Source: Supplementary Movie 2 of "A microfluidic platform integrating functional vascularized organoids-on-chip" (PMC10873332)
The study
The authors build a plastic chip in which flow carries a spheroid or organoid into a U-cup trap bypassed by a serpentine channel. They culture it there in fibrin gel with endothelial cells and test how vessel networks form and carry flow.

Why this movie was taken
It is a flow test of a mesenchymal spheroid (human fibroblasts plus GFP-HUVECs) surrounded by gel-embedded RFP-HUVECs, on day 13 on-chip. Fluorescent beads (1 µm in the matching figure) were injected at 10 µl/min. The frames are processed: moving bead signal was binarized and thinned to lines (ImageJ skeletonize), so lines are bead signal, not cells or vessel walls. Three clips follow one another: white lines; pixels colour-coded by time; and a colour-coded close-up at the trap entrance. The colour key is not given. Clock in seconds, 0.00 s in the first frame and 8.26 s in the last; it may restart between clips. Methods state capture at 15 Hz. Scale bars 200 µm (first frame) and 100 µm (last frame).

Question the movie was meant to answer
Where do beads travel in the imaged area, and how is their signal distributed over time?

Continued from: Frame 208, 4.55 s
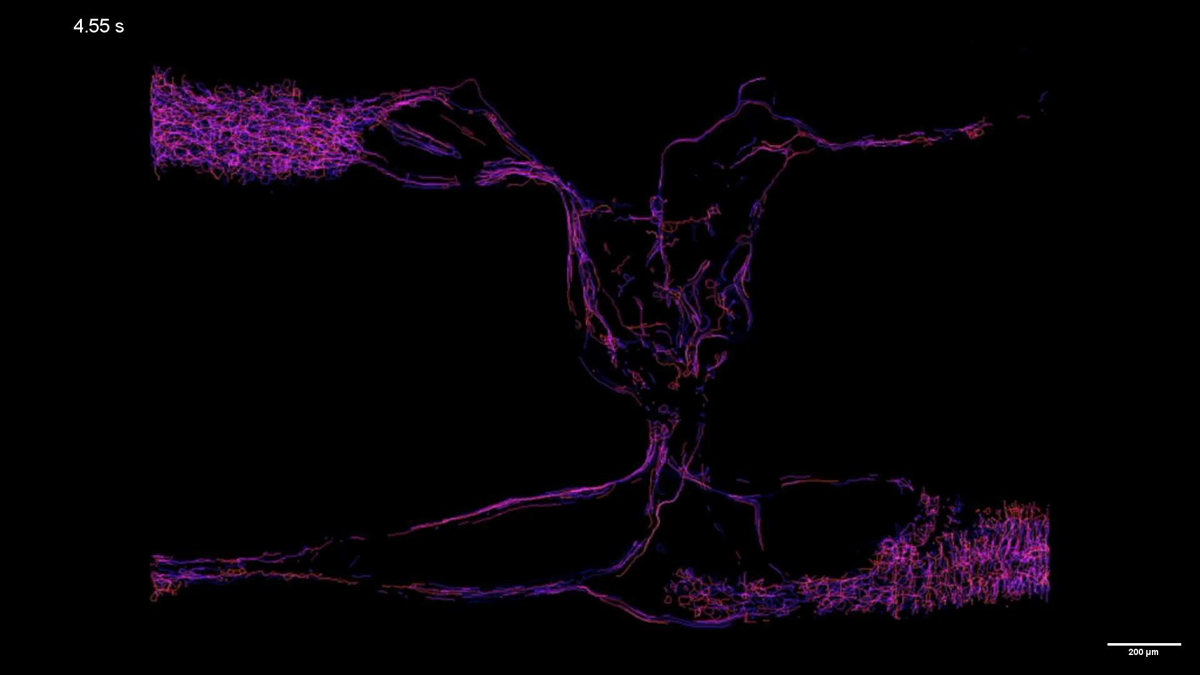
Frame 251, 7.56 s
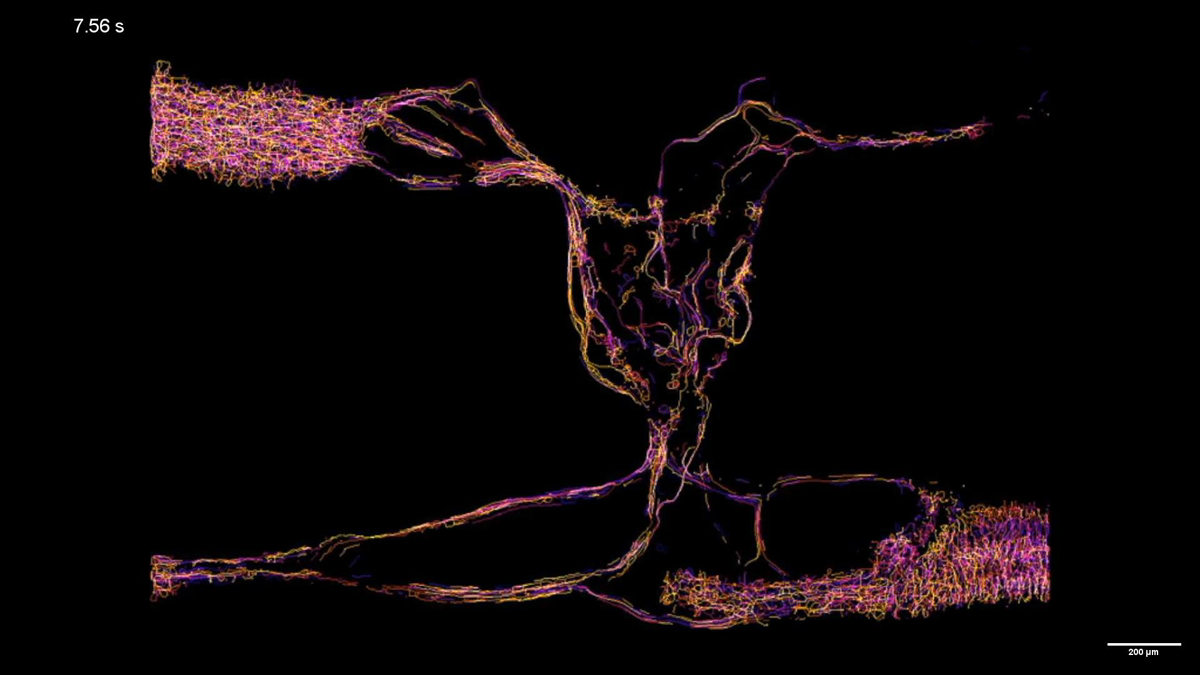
Beads are still travelling through the whole circuit, so perfusion lasts throughout the recorded interval. Late detections overlie earlier ones in both bead-rich channels, the descending path and the outgoing branches, with no tail end passing through.

Some routes gain most of their marks late. The outer strand of the descending path, sparse at 4.55 s, fills from about 5.5 s into a nearly continuous track along the trap's side. Its traffic probably rose as beads were partitioned unevenly at the upstream junction, though flow itself may not have changed. The neck's other strand also becomes more continuous.

Beyond the convergence, one outgoing branch now clearly forks: its short limb nearly reaches the bead-rich channel by about 5.0 s, and its arching limb later closes the gap at the fork, consistent with parallel lumens.

The crosswise route fills with short, crooked traces rather than smooth tracks, so slow or adhering beads at the spheroid or gel edge are as plausible as a vessel. Core perfusion remains unproven.

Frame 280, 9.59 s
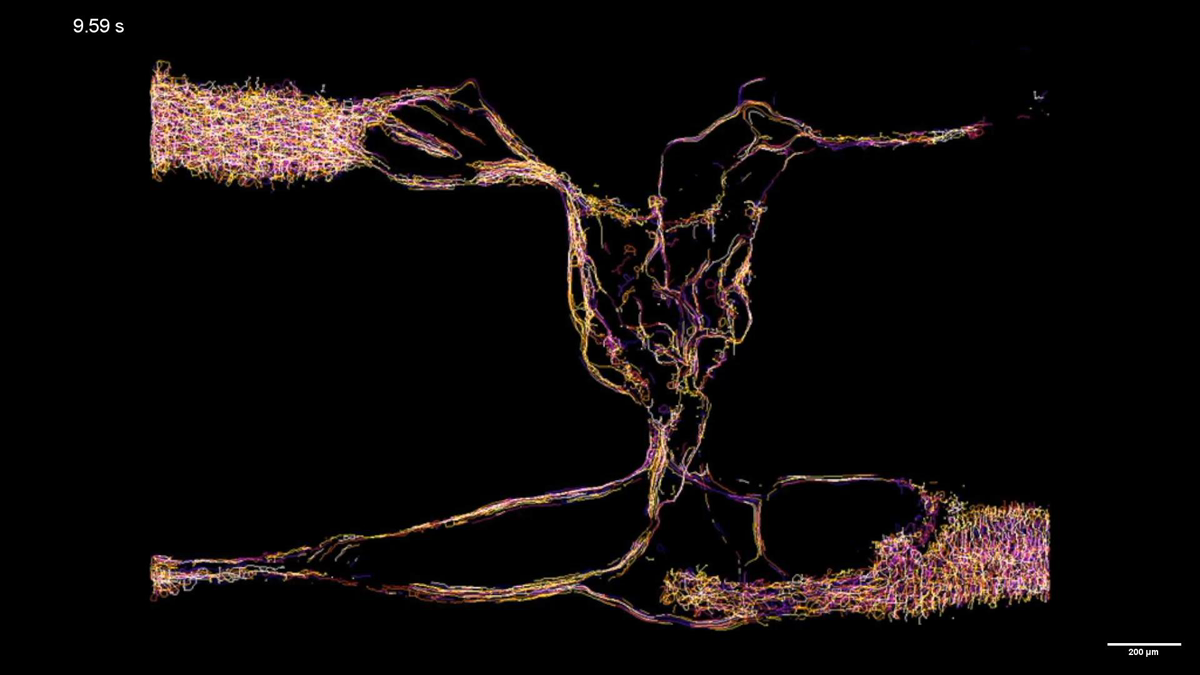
Perfusion continues to the end of this interval without opening another major route. The latest detections overlie older ones in both bead-rich channels, the descending path, the convergence and the outgoing branches, so beads still enter and cross the circuit after 9 s, as expected of durable, open lumens under sustained pressure.

Smaller connections become better sampled. The lower link from the upper channel closes its remaining gap before joining the descending path. The arching branch beyond the convergence gains a long, smooth late track by 9.59 s, so that lumen probably still carries occasional beads. The loop's far side gains late marks where it meets the trap, strengthening that connection. The faint strand from convergence to channel gains only fragments, although the unthinned recording shows bright beads passing through it, so it is an open lumen with occasional traffic that the lines record incompletely.

Near the trap's base, short traces lengthen and meet, but many remain tangled. Local flow there is more convincing, although flow through the spheroid's core is still unproven.

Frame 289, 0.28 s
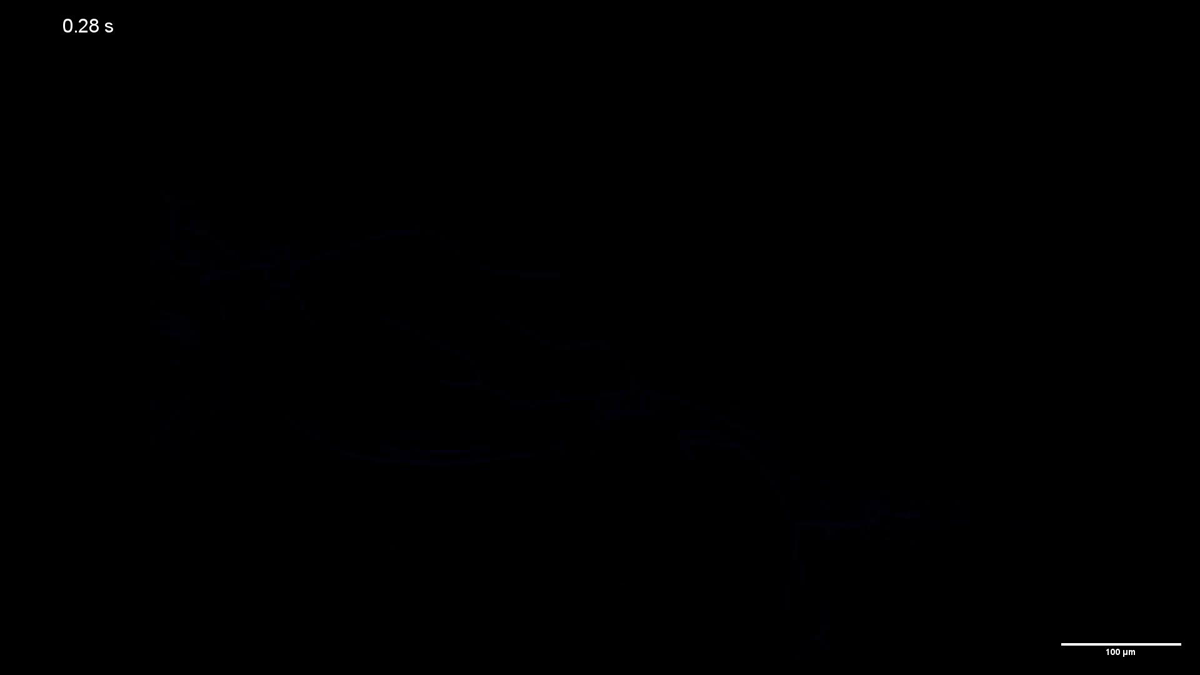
Flow has not stopped: the close-up clip has begun with a restarted clock, so only 0.28 s of bead detections are drawn, near the dark start of the time scale. By matching the routes, it appears to cover the end of the upper bead-rich channel, its links to the head of the descending path, and the trap mouth. These marks do not follow the first clip's filling sequence, so this is probably a separate recording and gives some independent support for the same layout. Beads already occupy several branches at once, as expected of parallel lumens perfused before the clip began.

An inner strand that ended blind in the wide view now seems to continue almost unbroken into the common trunk. The earlier end was therefore probably a detection gap, and this strand a third parallel link.

The trunk visibly forks: one limb starts down the trap's side, and the other runs about 100 µm across the mouth before breaking into fragments. These early crosswise marks weaken the earlier reading of sparse traffic there, although higher magnification may simply detect more beads. A vessel and gel-edge slip remain possible, and flow direction is unresolved.

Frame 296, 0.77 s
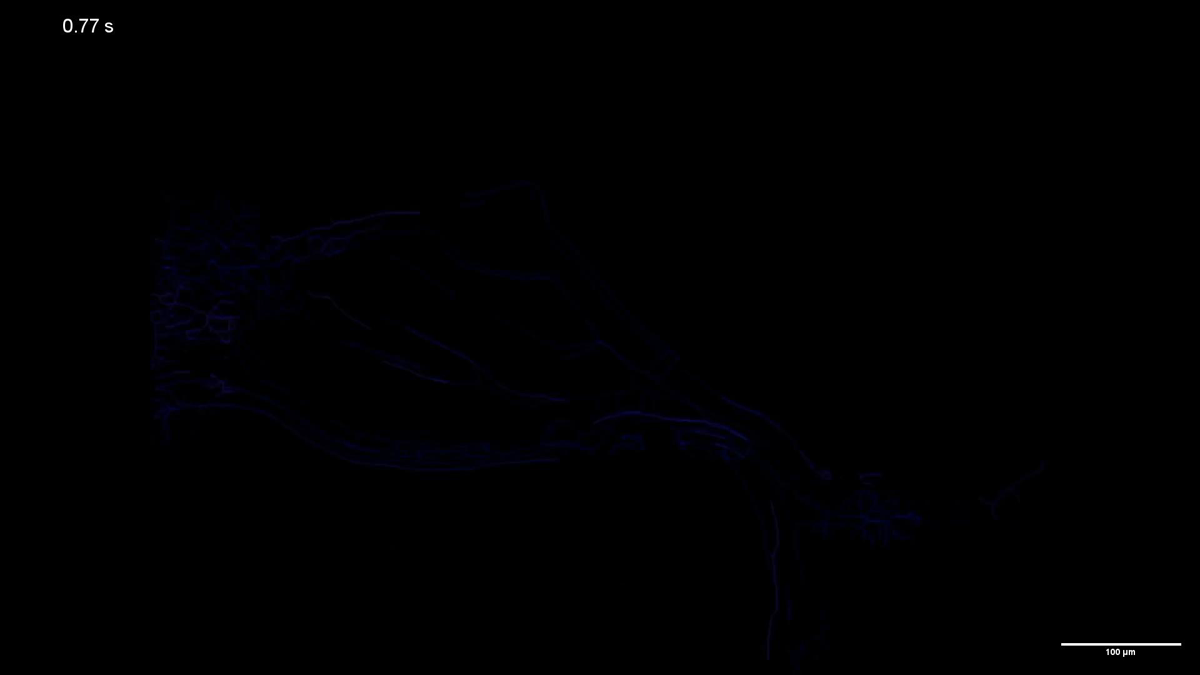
Beads are now sampling a fan of already open lumens that converges on the trap mouth, as expected where HUVEC tubes anastomose. The lower link traces back continuously to the bead-rich channel by 0.56 s, two inner strands meet in a Y, and an outermost strand, sharply bent at its far end, runs to the trunk. What looked like one trunk carries several side-by-side tracks, so it may be a wide vessel or a bundle.

Between 0.70 and 0.77 s, smooth stretches of roughly 125 µm appear along the trunk and the limb beside the trap, but of only about 55 µm in the inner strands. If each is one bead's streak, flow approaches 2 mm/s in the main route and is slower in the inner ones, probably through higher resistance. Direction remains unresolved.

At the mouth, a track from the outer side ends beside a thickening mesh, suggesting a second way in. A forked trace lies beyond it across a gap, so a continuous crosswise vessel is unproven.

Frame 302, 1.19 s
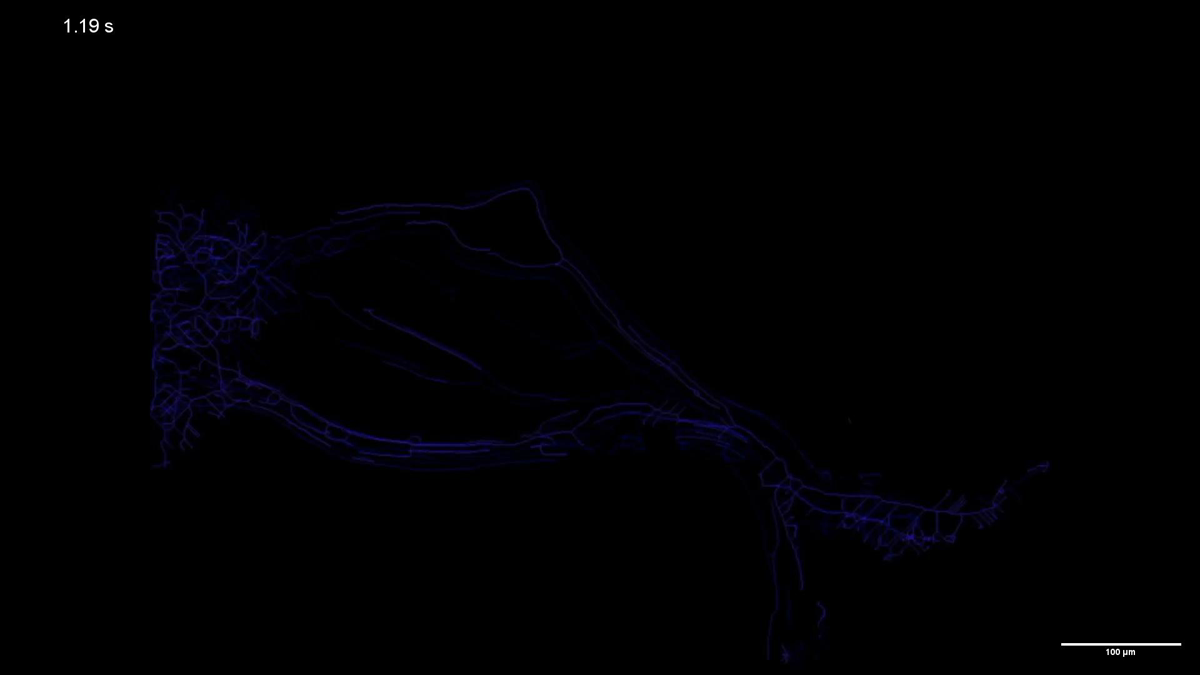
The beads now trace longer unbroken lumens through the fan, and the outermost one proves to be a full alternative route. Its track runs about 400 µm from near the bead-rich channel, around the sharp bend and down to the trunk. A second strand joins it just past the bend, so the two enclose an island, as expected of anastomosed HUVEC tubes.

Across the trap mouth, the track closes the earlier gap and reaches the forked trace, roughly 220 µm from the trunk. This strengthens the case for a continuous crosswise passage. Its many side spurs suggest thinning of a broad bead-filled space, so a wide vessel or gel-edge slip remains possible.

One inner strand gains a straight track of about 105 µm, weakening my inference that inner flow is slower. Little changes until 0.84 s, then most routes fill by 1.19 s. Part of this jump is drawing, because the earliest detections are shown almost black; a bead cluster may add to it. It establishes neither faster flow nor direction.

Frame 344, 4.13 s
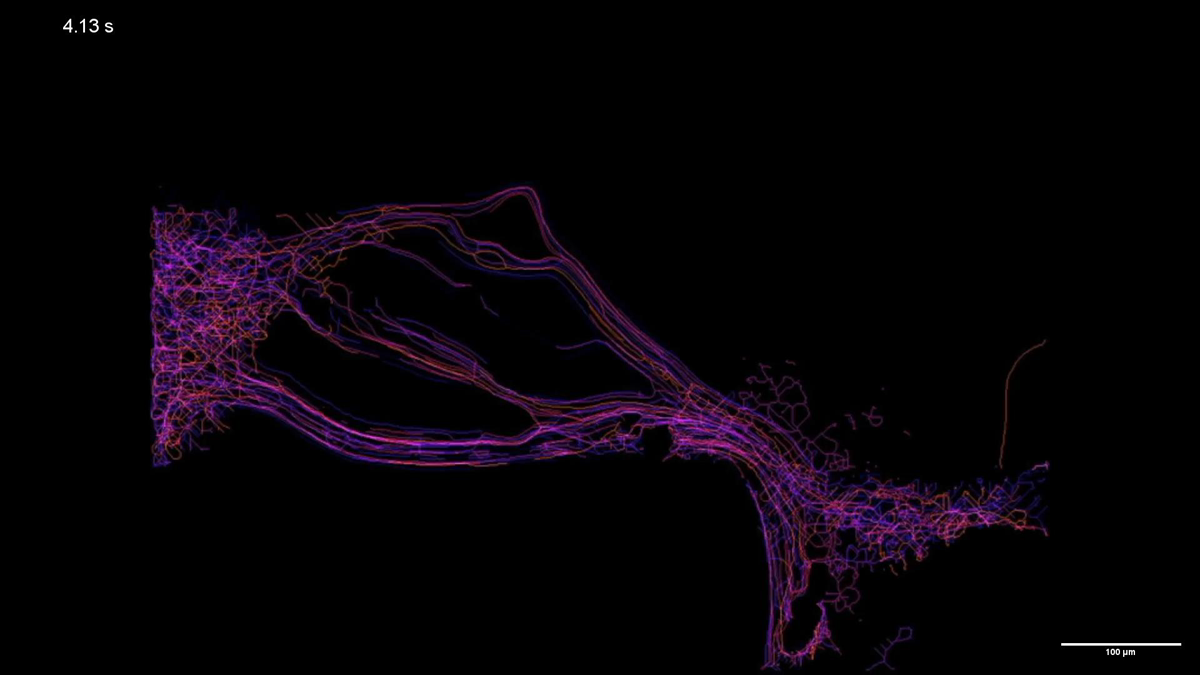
Beads now fill the fan from end to end, showing several parallel lumens between the bead-rich channel and the trap mouth. The inner strands gain a root at the channel by 1.68 s, and by about 2.7 s they run on to the lower link and trunk, so inner and lower lumens join before the mouth. Each main link carries several smooth, side-by-side tracks of mixed age, as expected of beads repeatedly using different streamlines in one lumen, or of bundled tubes. A shorter inner strand stops short of the trunk, but broken fragments cross most of the gap to a spur of it. In the raw wide recording a stationary bright clump, perhaps lodged beads, sits in that gap, so this strand may be a partly obstructed link.

Across the mouth, the crosswise route thickens into a tangled band rather than aligned tracks, favouring a broad space or gel-edge slip over a single narrow vessel. Polygonal marks beside the trunk appear together at 2.45 s and barely extend afterward; thinning of a brief bright patch is likelier than leakage or capillaries. Near the mouth's far side, a smooth track of about 120 µm appears in one step after 3.64 s, probably an occasional bead in a loop vessel. Direction remains unresolved.

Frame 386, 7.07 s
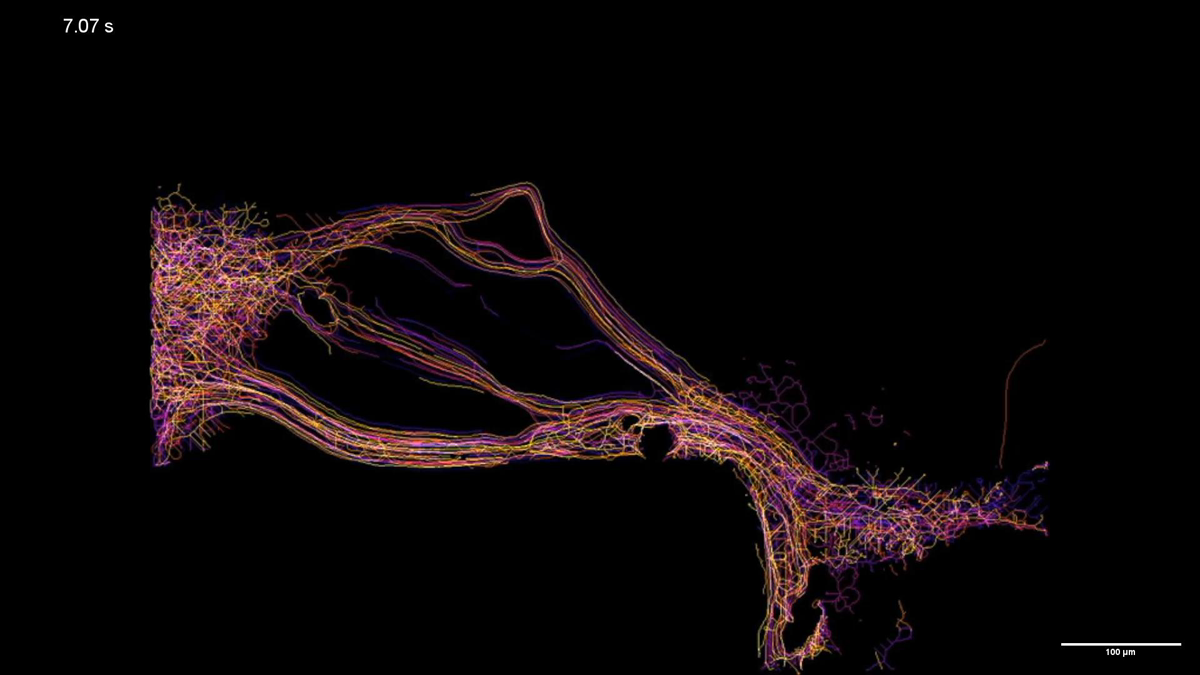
Beads keep passing through the whole fan of lumens for another 2.9 s. Late tracks overlie older ones in the outer, inner and lower links, the trunk and the limb beside the trap, so these parallel routes stay perfused together, with no blockage or diversion evident.

Where the lower link meets the trunk, beads skirt a rounded space about 25-30 µm across. They enclose it on three sides, while the side along the lower margin of the track bundle stays open. Flow is thus deflected past one side there or not recorded in that spot; a cell clump, tissue or gel could indent the lumen, or a stationary bright object could be lost when motion is extracted. In the wide clip, tracks run across the matching spot, so a permanent pillar is doubtful. The limb beside the trap fills between its earlier strands, favouring one wide lumen over separate tubes.

Other traces gain almost no late beads: the shorter inner strand beyond its root, the isolated loop track and the polygonal marks. This supports the earlier reading that the polygons were a brief bright patch. Late crosswise detections remain a spurred mesh concentrated nearer the trunk, consistent with a broad space or gel-edge slip. Flow direction and core perfusion remain unresolved.

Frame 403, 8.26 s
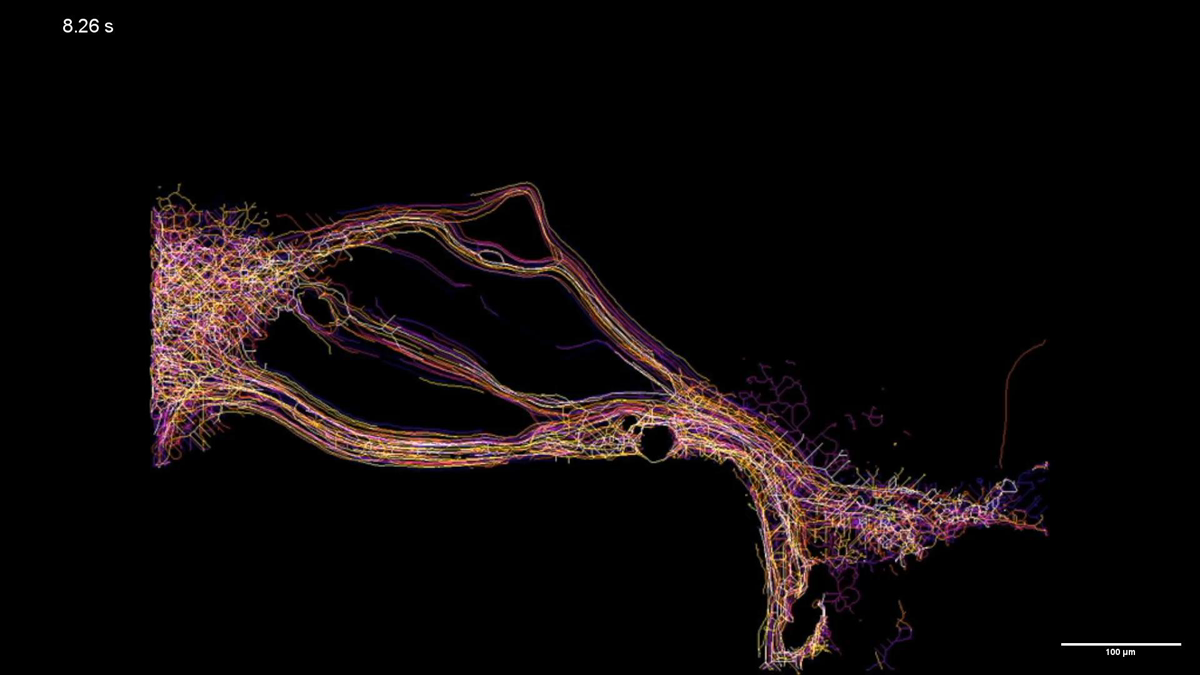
Perfusion continues through the final 1.2 s, and beads open no new main route. The lower link gains most of its new tracks by about 7.5 s, while the outer and inner links gain many after 7.7 s. All three links still carry beads, but their traffic comes intermittently, probably as beads are partitioned unevenly at the channel.

Around the island in the outer link, the latest beads mostly take the inner limb rather than the sharp bend, perhaps because this shorter path offers less resistance. Where the lower link meets the trunk, a single arc at about 7.5 s closes the open side of the empty space. One bead may have passed around an obstacle on its far side, which would be the first sign that flow splits there, but the outline of a stationary object could also be thinned into such an arc.

Across the mouth, late detections reach the far side but remain spurred and looped, so a broad space or gel-edge slip is still as plausible as a vessel. The shorter inner strand and the polygonal marks gain almost nothing. The clip supports sustained flow through parallel, anastomosed lumens to the trap entrance; flow direction and core perfusion remain unproven.

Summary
The engineered vascular bed behaves as a perfused circuit. In similar co-cultures, fibroblasts help endothelial cells build connected, perfusable tubes in fibrin (PMC6944695); here, beads test on day 13 which spaces are open and connected. Beads already occupy many routes at 0.00 s, so these spaces existed before recording. By 8.19 s in the first clip, accumulated tracks join the upper bead-rich channel, the path beside the trap, the central convergence and branches toward the lower channels, with a loop on the trap's other side. Major routes appear within about 2 s; less-used connections fill later.

The time-coded clip replays the same beads with their age added: early and late detections interleave by 4.55 s and continue to 9.59 s, so beads keep passing rather than crossing as one pulse. The close-up (0.28-8.26 s) is probably a separate recording and shows the same outer, inner and lower links merging before the trap mouth. Lines accumulate, so growing density means more detections, not vessel growth or faster flow. Large dark areas argue against widespread bead escape into fibrin.

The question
The movie answers this partly. Where beads travel in projection is clear: 8.19 s shows the channels, parallel links, the trap's side, the loop, the convergence and its outgoing branches. Timing is clear only broadly. At 4.55 s and 9.59 s of the second clip, and 8.26 s of the close-up, detections of different ages overlap along the main routes, showing repeated traffic; minor routes are sampled more sporadically. Without a colour key, exact times cannot be read from one frame, and the earliest marks are drawn almost black. New beads appear only about every second video frame, so if each update is one 15 Hz camera frame, real time is about half the clock. The same anatomy also gives lengths differing by about a third between the two scale bars. Steadiness and true speed remain unresolved.

The lines alone do not give flow direction. In the unthinned recording of the same beads (Movie 1), bright beads step from the neck outward along the side branch and the faint strand toward the lower bead-rich channel, by roughly 200 µm per camera frame (about 3 mm/s at 15 Hz). This fits flow leaving the trap through its neck on that side; the other routes gave no clear direction. Traces inside the trap show beads in or over the spheroid, but without depth or vessel walls they cannot prove core perfusion.

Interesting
1. Where the lower link meets the trunk, beads skirt a rounded empty space about 25-30 µm across, open on one side until a single arc closes it at about 7.5 s. A cell clump, tissue or gel could divide the flow, or a stationary bright object could be lost in motion extraction. Because wide-view tracks cross the matching spot, a lasting pillar is doubtful; confidence in an obstacle is moderate to low. Raw close-up frames with confocal HUVEC and nuclear imaging would test this.

2. Around the outer link's island, the latest beads favour the inner limb over the sharp bend, which gains little after about 6 s. Lower resistance or chance partitioning could explain this; if flow bias persists, the bend might regress. Confidence is low. Track single beads at high speed, model flow from measured diameters, and re-image days later.

3. Across the trap mouth, tracks form a spurred mesh, unlike the aligned tracks in the links. Slow beads in a broad space, beads crossing out of focus, gel-edge slip or an irregular vessel could produce it. The difference is moderately certain, though thinning may exaggerate it. Raw movies with confocal wall staining, plus an endothelial-free gel control, would discriminate.

